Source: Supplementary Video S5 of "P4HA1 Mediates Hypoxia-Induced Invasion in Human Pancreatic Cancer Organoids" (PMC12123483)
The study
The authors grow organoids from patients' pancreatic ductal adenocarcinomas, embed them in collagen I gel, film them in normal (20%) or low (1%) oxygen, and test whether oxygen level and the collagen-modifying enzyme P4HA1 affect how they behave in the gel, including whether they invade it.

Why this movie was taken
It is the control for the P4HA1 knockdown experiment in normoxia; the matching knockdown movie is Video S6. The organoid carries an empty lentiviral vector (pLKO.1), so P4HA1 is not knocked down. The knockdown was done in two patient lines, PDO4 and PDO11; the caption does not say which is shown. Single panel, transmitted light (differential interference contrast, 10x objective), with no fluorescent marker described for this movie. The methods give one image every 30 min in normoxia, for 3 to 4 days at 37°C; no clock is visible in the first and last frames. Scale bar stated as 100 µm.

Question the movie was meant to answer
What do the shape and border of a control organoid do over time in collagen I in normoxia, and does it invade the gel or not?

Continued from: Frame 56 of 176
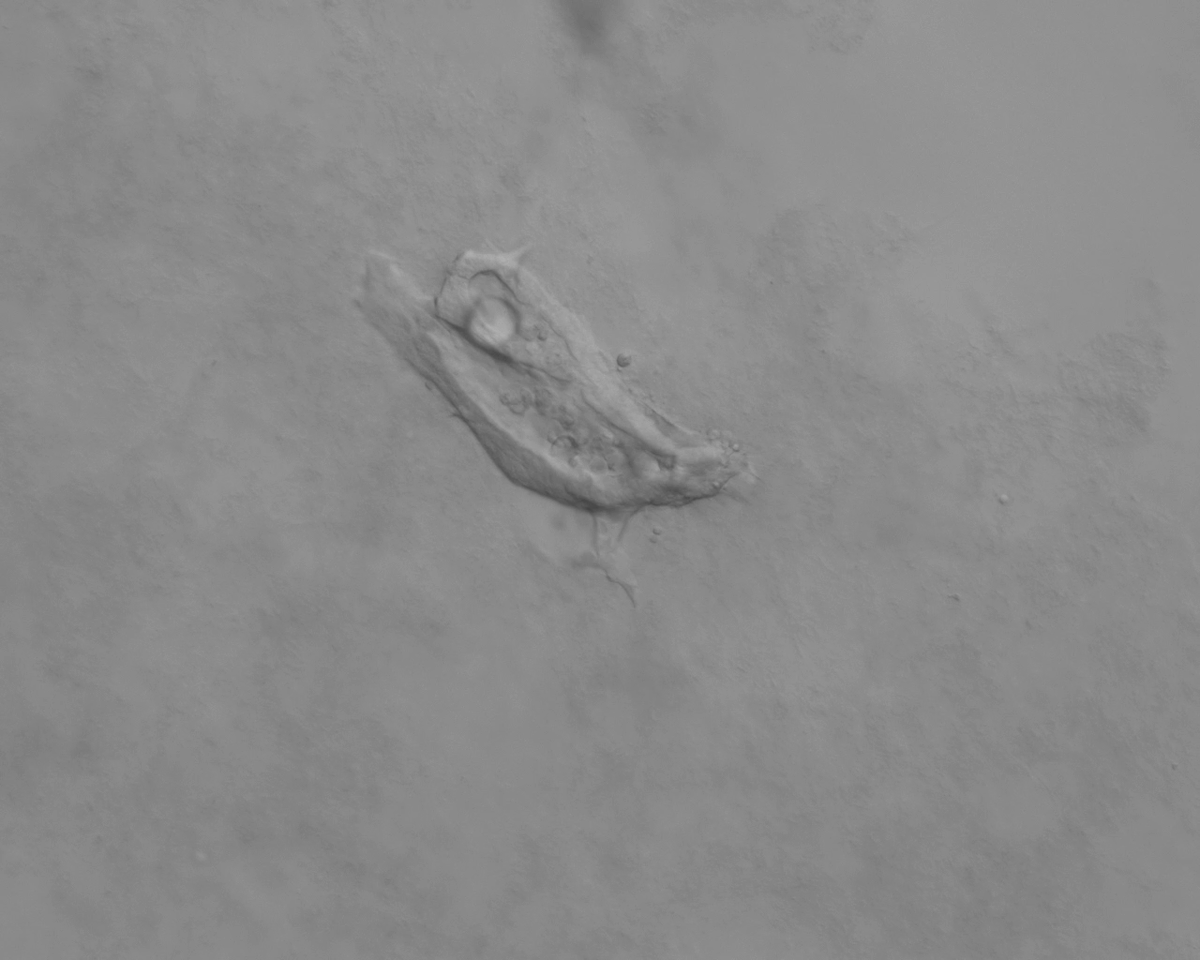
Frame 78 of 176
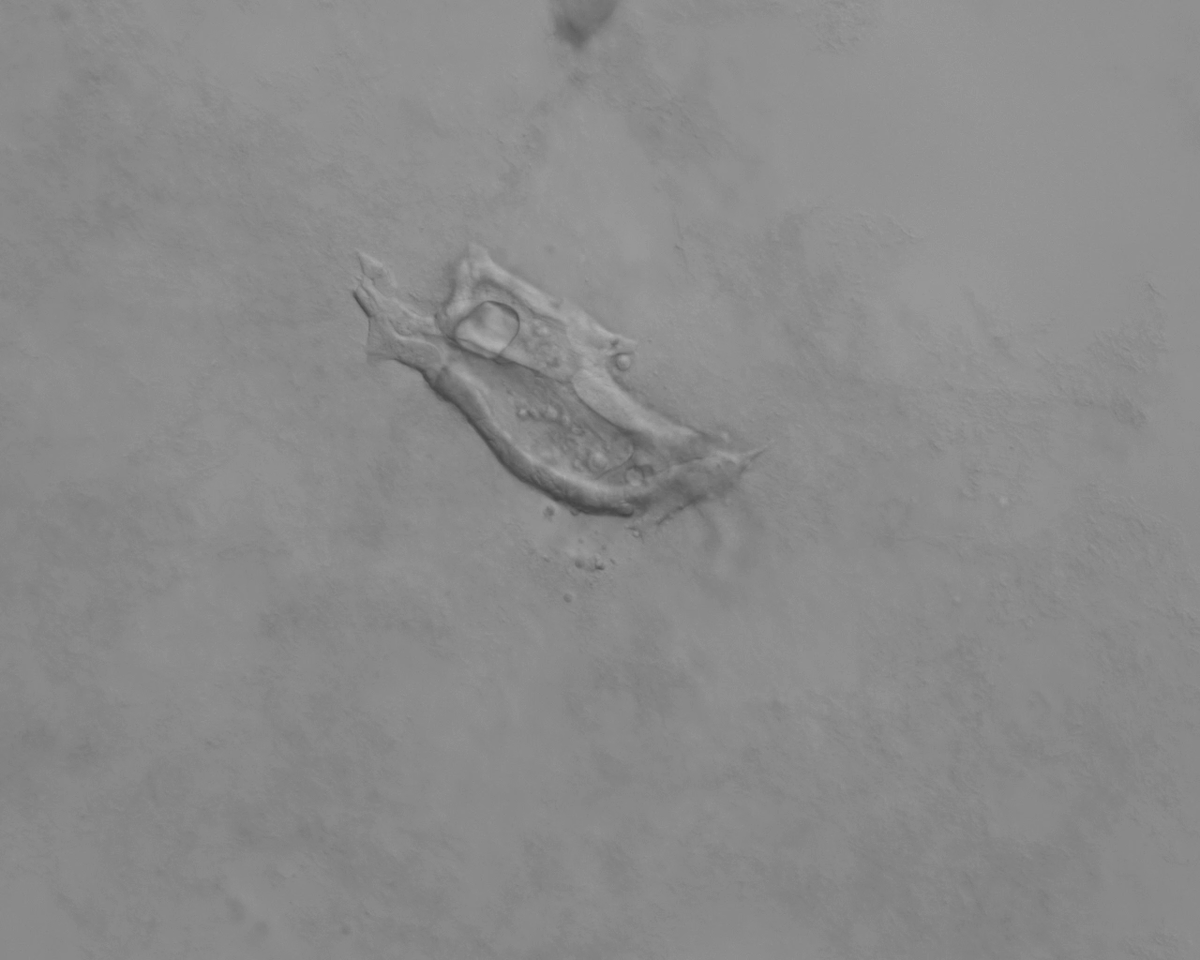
The organoid keeps probing the collagen but gains almost no ground over these 11 hours, while its interior reorganises around fluid-filled spaces. Protrusions turn over at each site: the branched one at the base shortens and is gone within about five hours, leaving only debris, so it did not become an invasion path. The opposite end sends out a long spike obliquely, then replaces it with a point in a new direction. The left finger spreads into a many-horned fan, then narrows to a forked tip near its earlier limit. Probably actin-driven protrusions form faster than their adhesions mature, so contraction pulls most of them back.

Inside, the central cleft widens into a smooth-edged space between thick walls, holding rounded, probably shed cells; I read it as reopened lumen. The vesicle enlarges and becomes angular, as if pressed by neighbouring cells. Meanwhile the upper flank bulges into a new corner and meets the small body, which has stayed put, supporting its reading as shed. The cells remain one cohesive group.

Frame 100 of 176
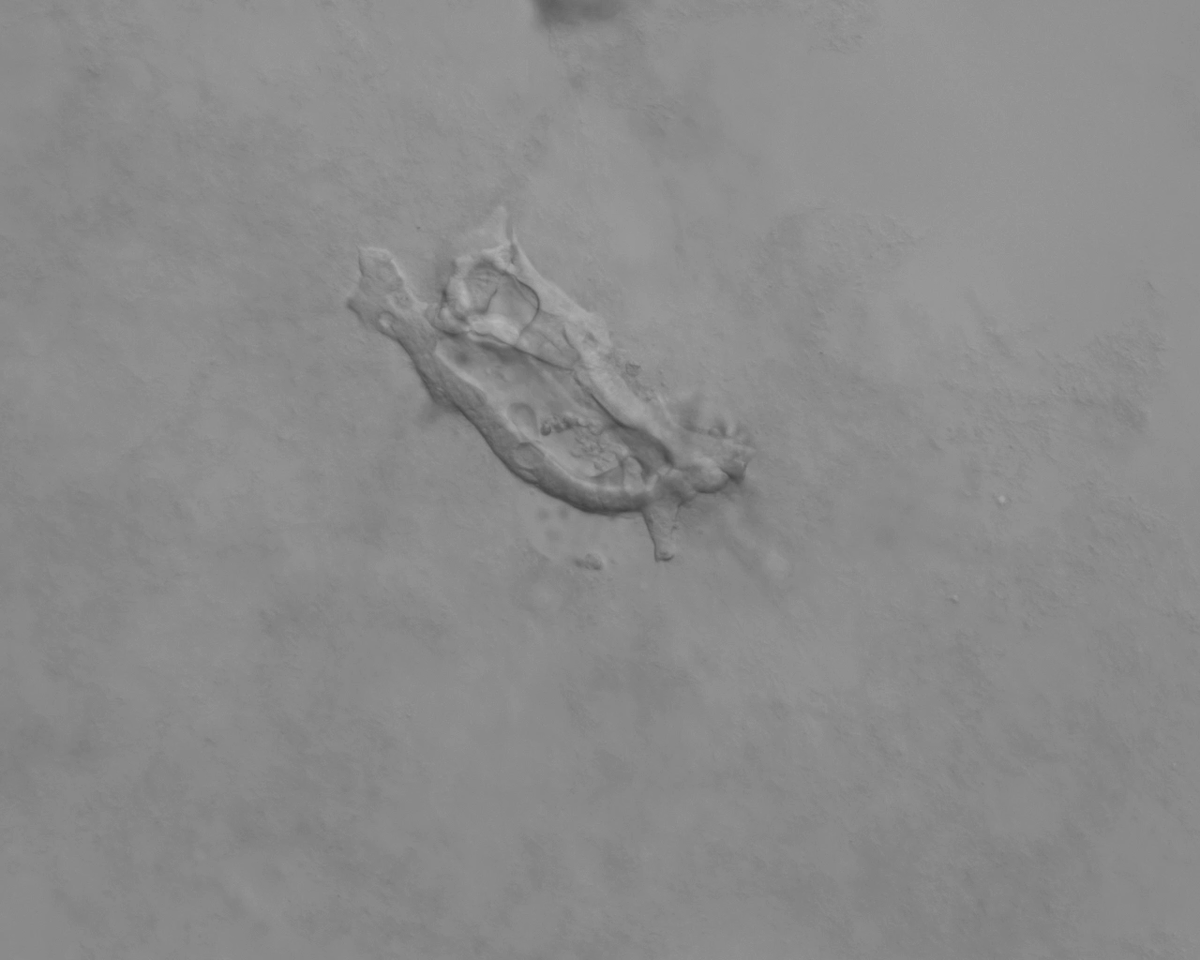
The organoid renews its grip on the collagen at several sites while its overall reach barely changes. The left finger spreads its horns, then withdraws them and by about midway has rounded into a thick, blunt club near its earlier limit, so cell body has probably moved forward as the leading edge paused. The neighbouring shoulder instead pushes out a spike, blurred at first and then a sharp point. It heads roughly toward another tissue mass along a faint track in the gel, perhaps collagen aligned by pulling from both sides.

Near the opposite end, cells send out thin, changing spikes; one lengthens, then ends as a shorter, thicker stub, resembling the earlier probe-then-fill sequence. Beside it, a broader process outside the focal plane stays present throughout, swings outward and lengthens. This deep process persists longer than most sharp spikes, so the focal plane probably misses part of the invasion. The end itself loses its point and becomes knobbly, probably as cells round up or bleb.

The main lumen widens slightly and keeps its shed cells, supporting a lasting, walled space. The vesicle widens and gains an internal ridge, probably a fold or neighbouring cells pressing on it. No cell visibly leaves the group.

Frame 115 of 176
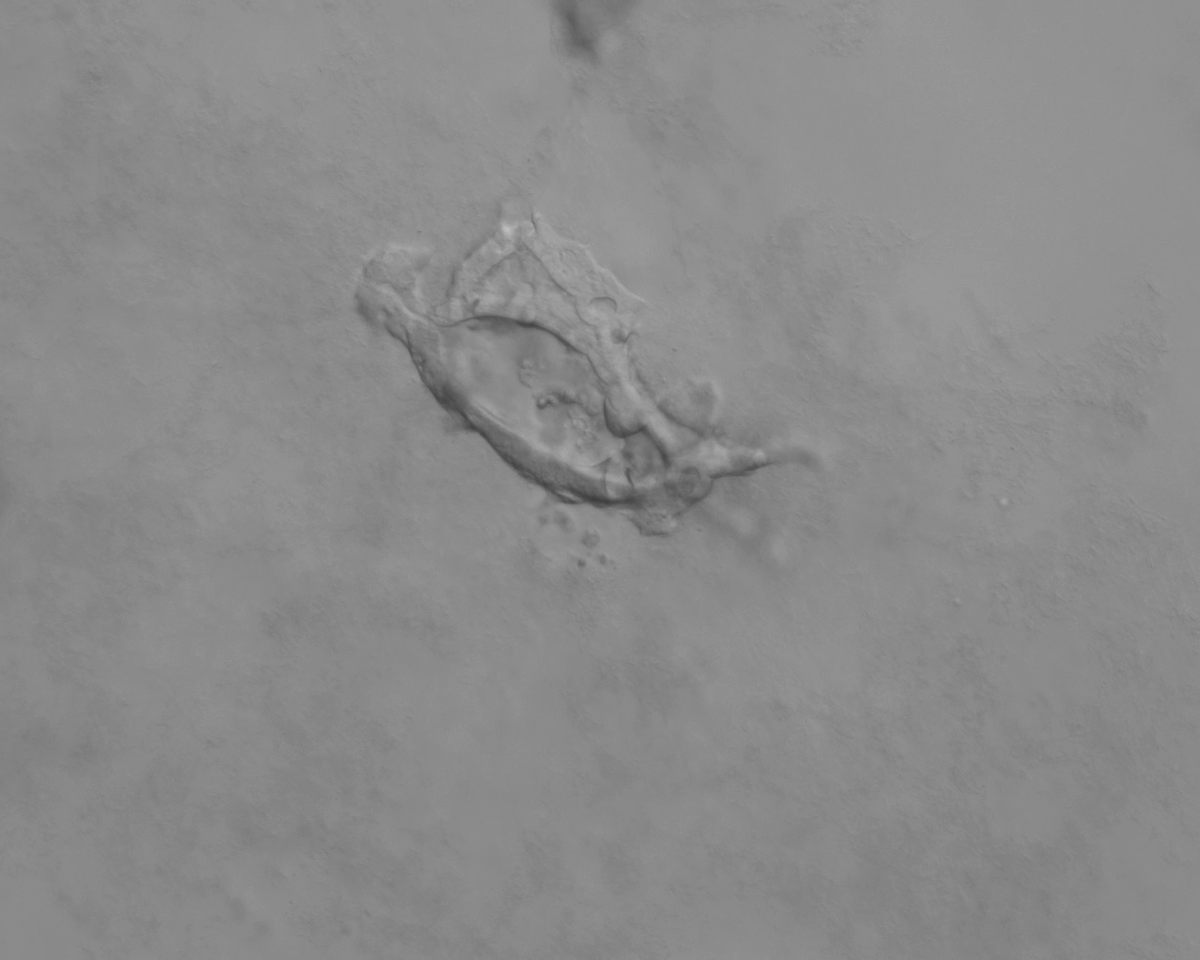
The organoid's main lumen inflates by roughly 40% in section as its second compartment collapses, while cells gain most ground along the upper flank. The vesicle stays open for about five hours, then shrinks to a small remnant within roughly 90 minutes. Over the same period the main lumen's roof arches upward and its lower wall thins. The vesicle may have drained or merged into the main lumen; rising pressure can drive lumens of pancreatic spheres to fuse [PMC12238380]. No opening is visible, so leakage outward or compression by the swelling lumen remain possible. The outer contour does not collapse as it did early on, so the main wall is probably still sealed.

Beyond the lost vesicle, cells spread the upper flank into a thin, jagged sheet, a steady gain in ground. The opposite end first sends out a faint spike, loses it, then forms a longer tapered one, again probing before any lasting advance. The basal stub reaches the debris, then folds back against the wall; the debris then lies scattered, perhaps pulled apart by that contact.

Beneath the debris, a faint, out-of-focus body slides outward and brightens, then fades back toward the base. It could be the tip of a process running outside the focal plane or a cell there. The left finger gains nothing, and no cell clearly leaves the group.

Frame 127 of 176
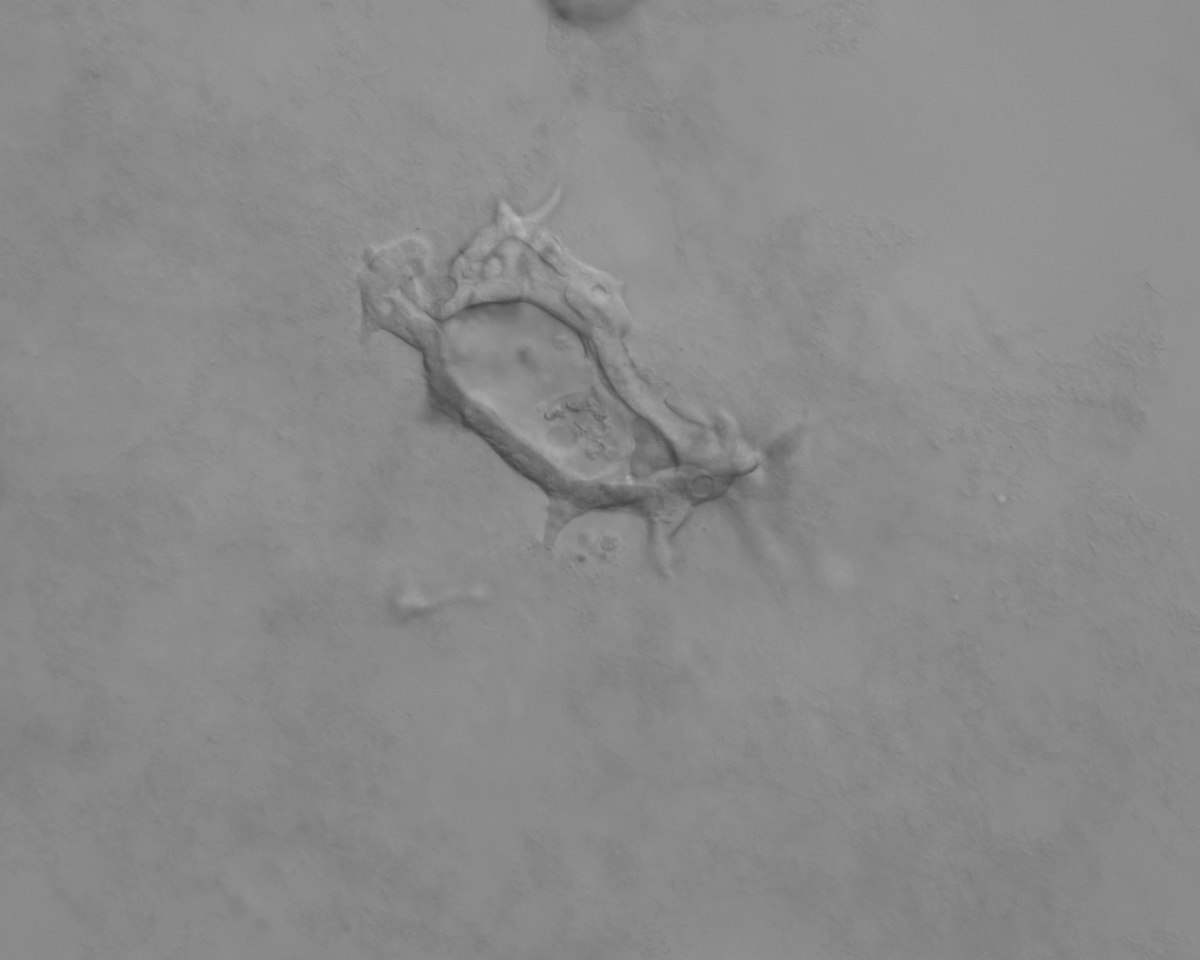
The organoid may now be losing its first single cell to the collagen, while its other fronts mostly exchange grip for no net gain. A faint body reappears beneath the basal debris about two hours in, where a similar one came and went earlier. An hour later it is a bright, compact body seemingly tethered to the base by a thin process; it then stretches out and moves off by roughly a quarter of the organoid's length in three hours, leaving a clear gap. This suggests a cell crawling away after breaking its junctions, but it is out of focus and could have come from another plane. A second faint, round body hovers beyond the blurred process under the opposite end, so such bodies may also be tips of processes lying outside the focal plane.

Two basal prongs end up flanking the debris. One extends and retracts repeatedly; the other forms where the tether was and persists.

The thin upper sheet draws back within about three hours, so its earlier gain was temporary; its apex keeps a long, curved process. The opposite end's tapered spike also retracts. The lumen stays inflated as its inward bulge flattens, probably under fluid pressure, so the wall appears sealed.

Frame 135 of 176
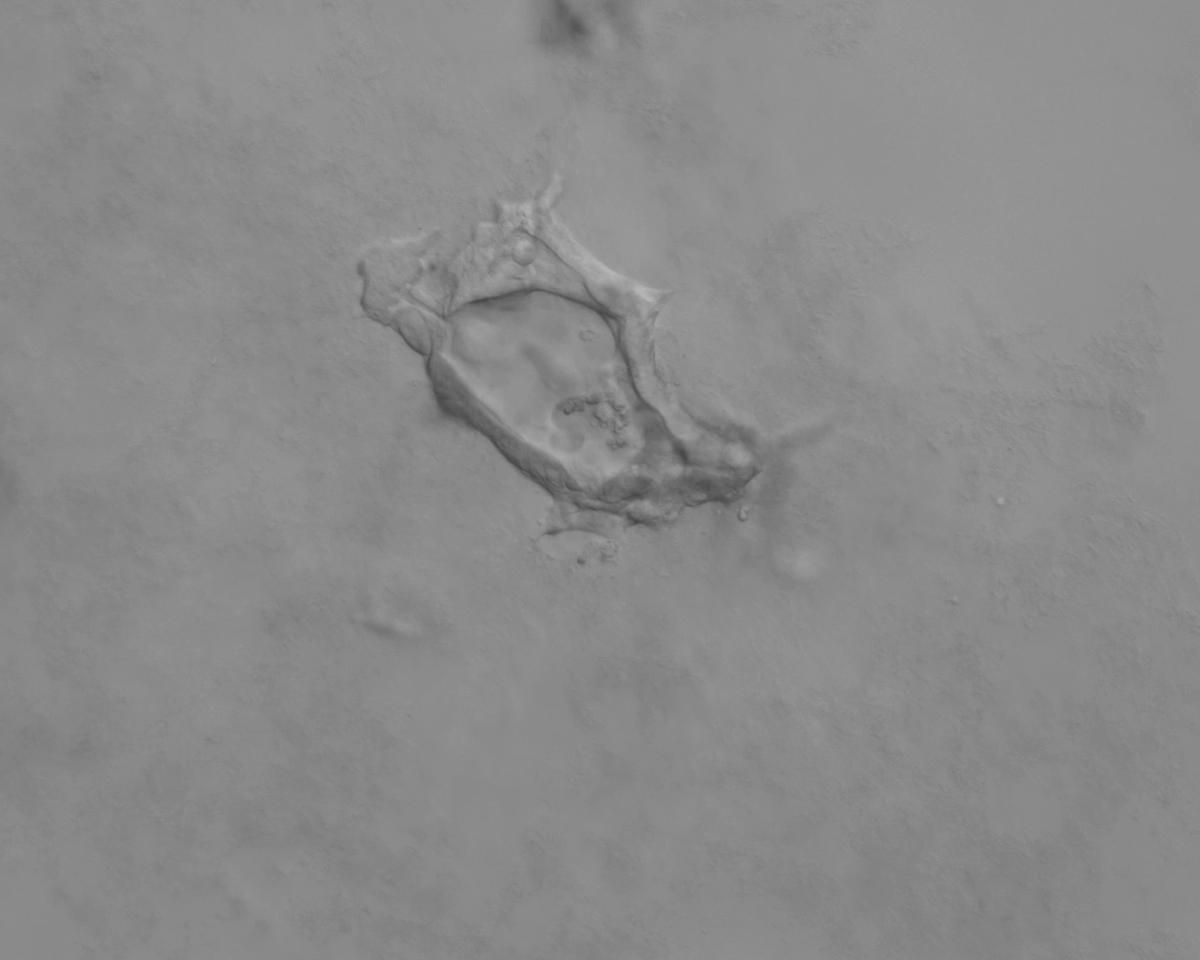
The organoid withdraws its basal protrusions while tightening its hold on the collagen along the upper flank. One basal prong briefly lengthens, bends, then shrinks to a stub within about two hours, so its persistence was short. The other flattens into a thin arch over the debris. The nearby base becomes thick and lumpy, probably as retracted cell material and contracting cells bunch there.

On the upper flank, a shoulder sharpens into a point that persists from about 90 minutes on, and the edge between it and the apex turns concave, as expected if actomyosin pulls between two anchored sites. The opposite end extends a faint, straight spike, and the left finger spreads toward its neighbour, largely filling their notch.

The possible single cell loses its trailing process, moves slightly farther, then stalls and blurs, so sustained migration is not shown. The lumen widens slightly and keeps its shed cells, so its wall still appears sealed.

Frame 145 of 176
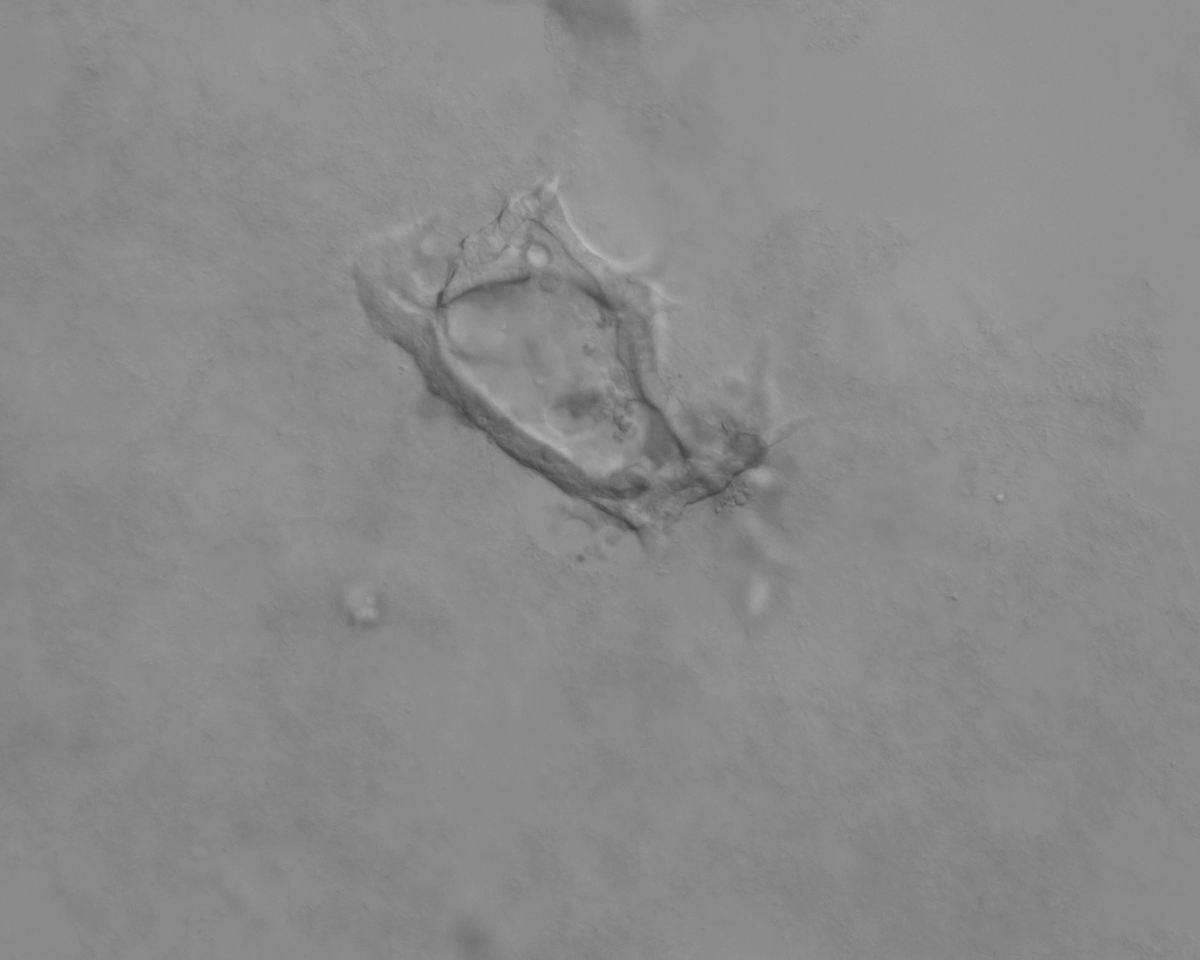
The organoid shifts its probing to the end opposite the left finger, where cells push several protrusions into the collagen without carrying the main body forward. The oblique spike there is lost within an hour as a blurred lobe spreads beside it; later a thin, straight process and faint upward ones appear. Below this end, the blurred process that has stood outside the focal plane for more than a day is remodelled. The round body beyond it swings back toward the organoid, and from about 90 minutes the two line up into a longer streak ending in a bright, elongated body. This may be a swollen process tip drawn inward or a cell beside it; its link to the organoid is unresolved.

The upper shoulder's point retracts early and fine spikes return late, so that grip was less durable than I suggested. The apex process also shortens, while the left finger smooths into a broad lobe. At the base, the arch disappears and short points form and fold back.

The possible single cell briefly forks, becomes lumpy, then ends compact after little net movement. Blebbing, death or rounding for division could explain this. The lumen stays open, so secretion and a sealed wall probably persist.

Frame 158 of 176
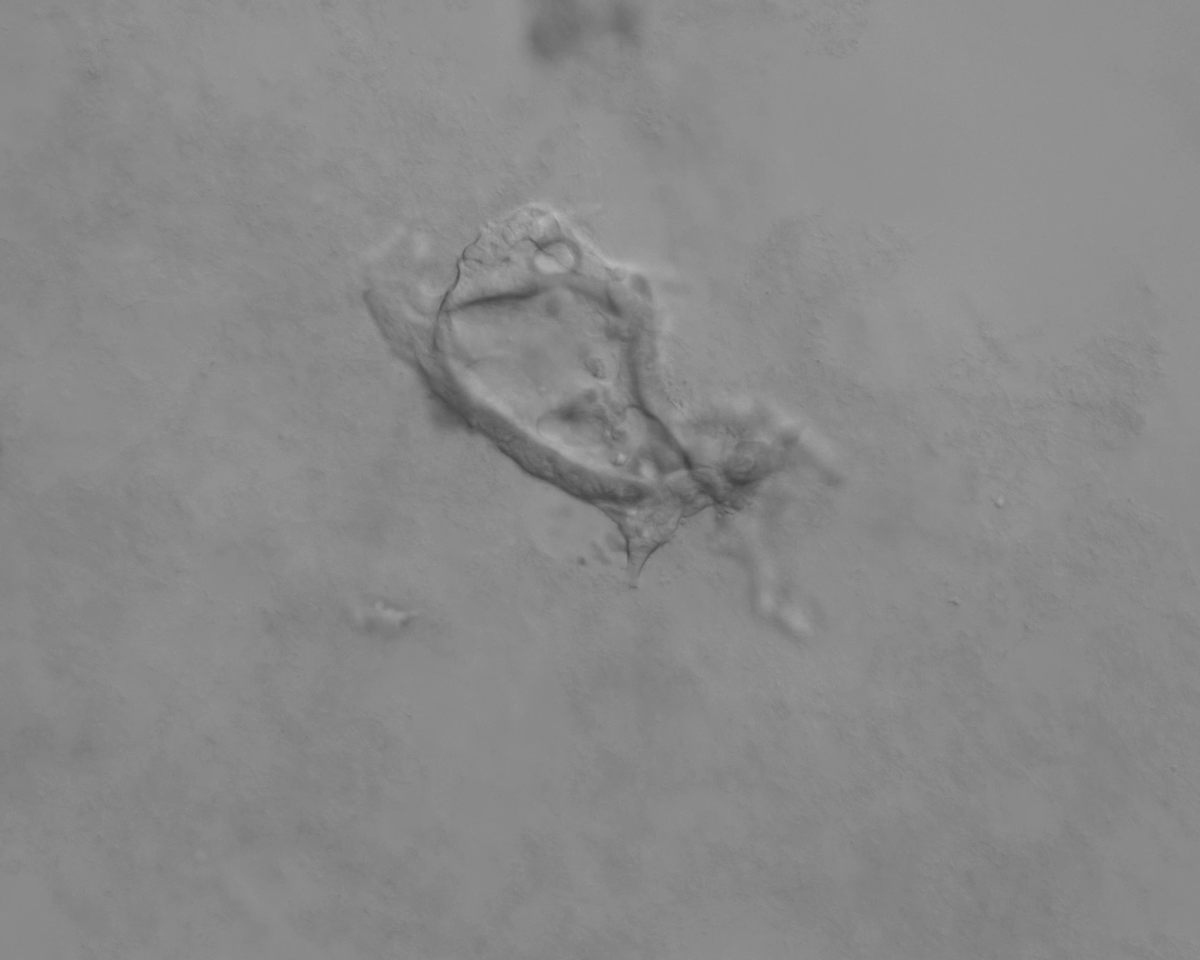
The organoid shifts its outward reach to the base and the end opposite the left finger, while the upper flank loses its grip. At the base, cells push out a point within an hour, pull it back, then build a longer cone that has lasted about two hours, again probing before holding. At the opposite end, the earlier streak dims, then returns as a longer, bent process that appears continuous with the organoid. This favours an attached protrusion or thin strand over a separate cell, though it is out of focus.

The apex regrows a tall spike but loses it within the last hour and rounds into a dome, as if its adhesions released under tension. The left finger narrows and blurs. Beneath the apex, a small vesicle steadily roughly doubles in width, probably a new lumen or vacuole filling with fluid, while the main lumen stays open.

The possible single cell repeatedly elongates and shortens with little net travel. That makes death less likely, and no daughter cells appear.

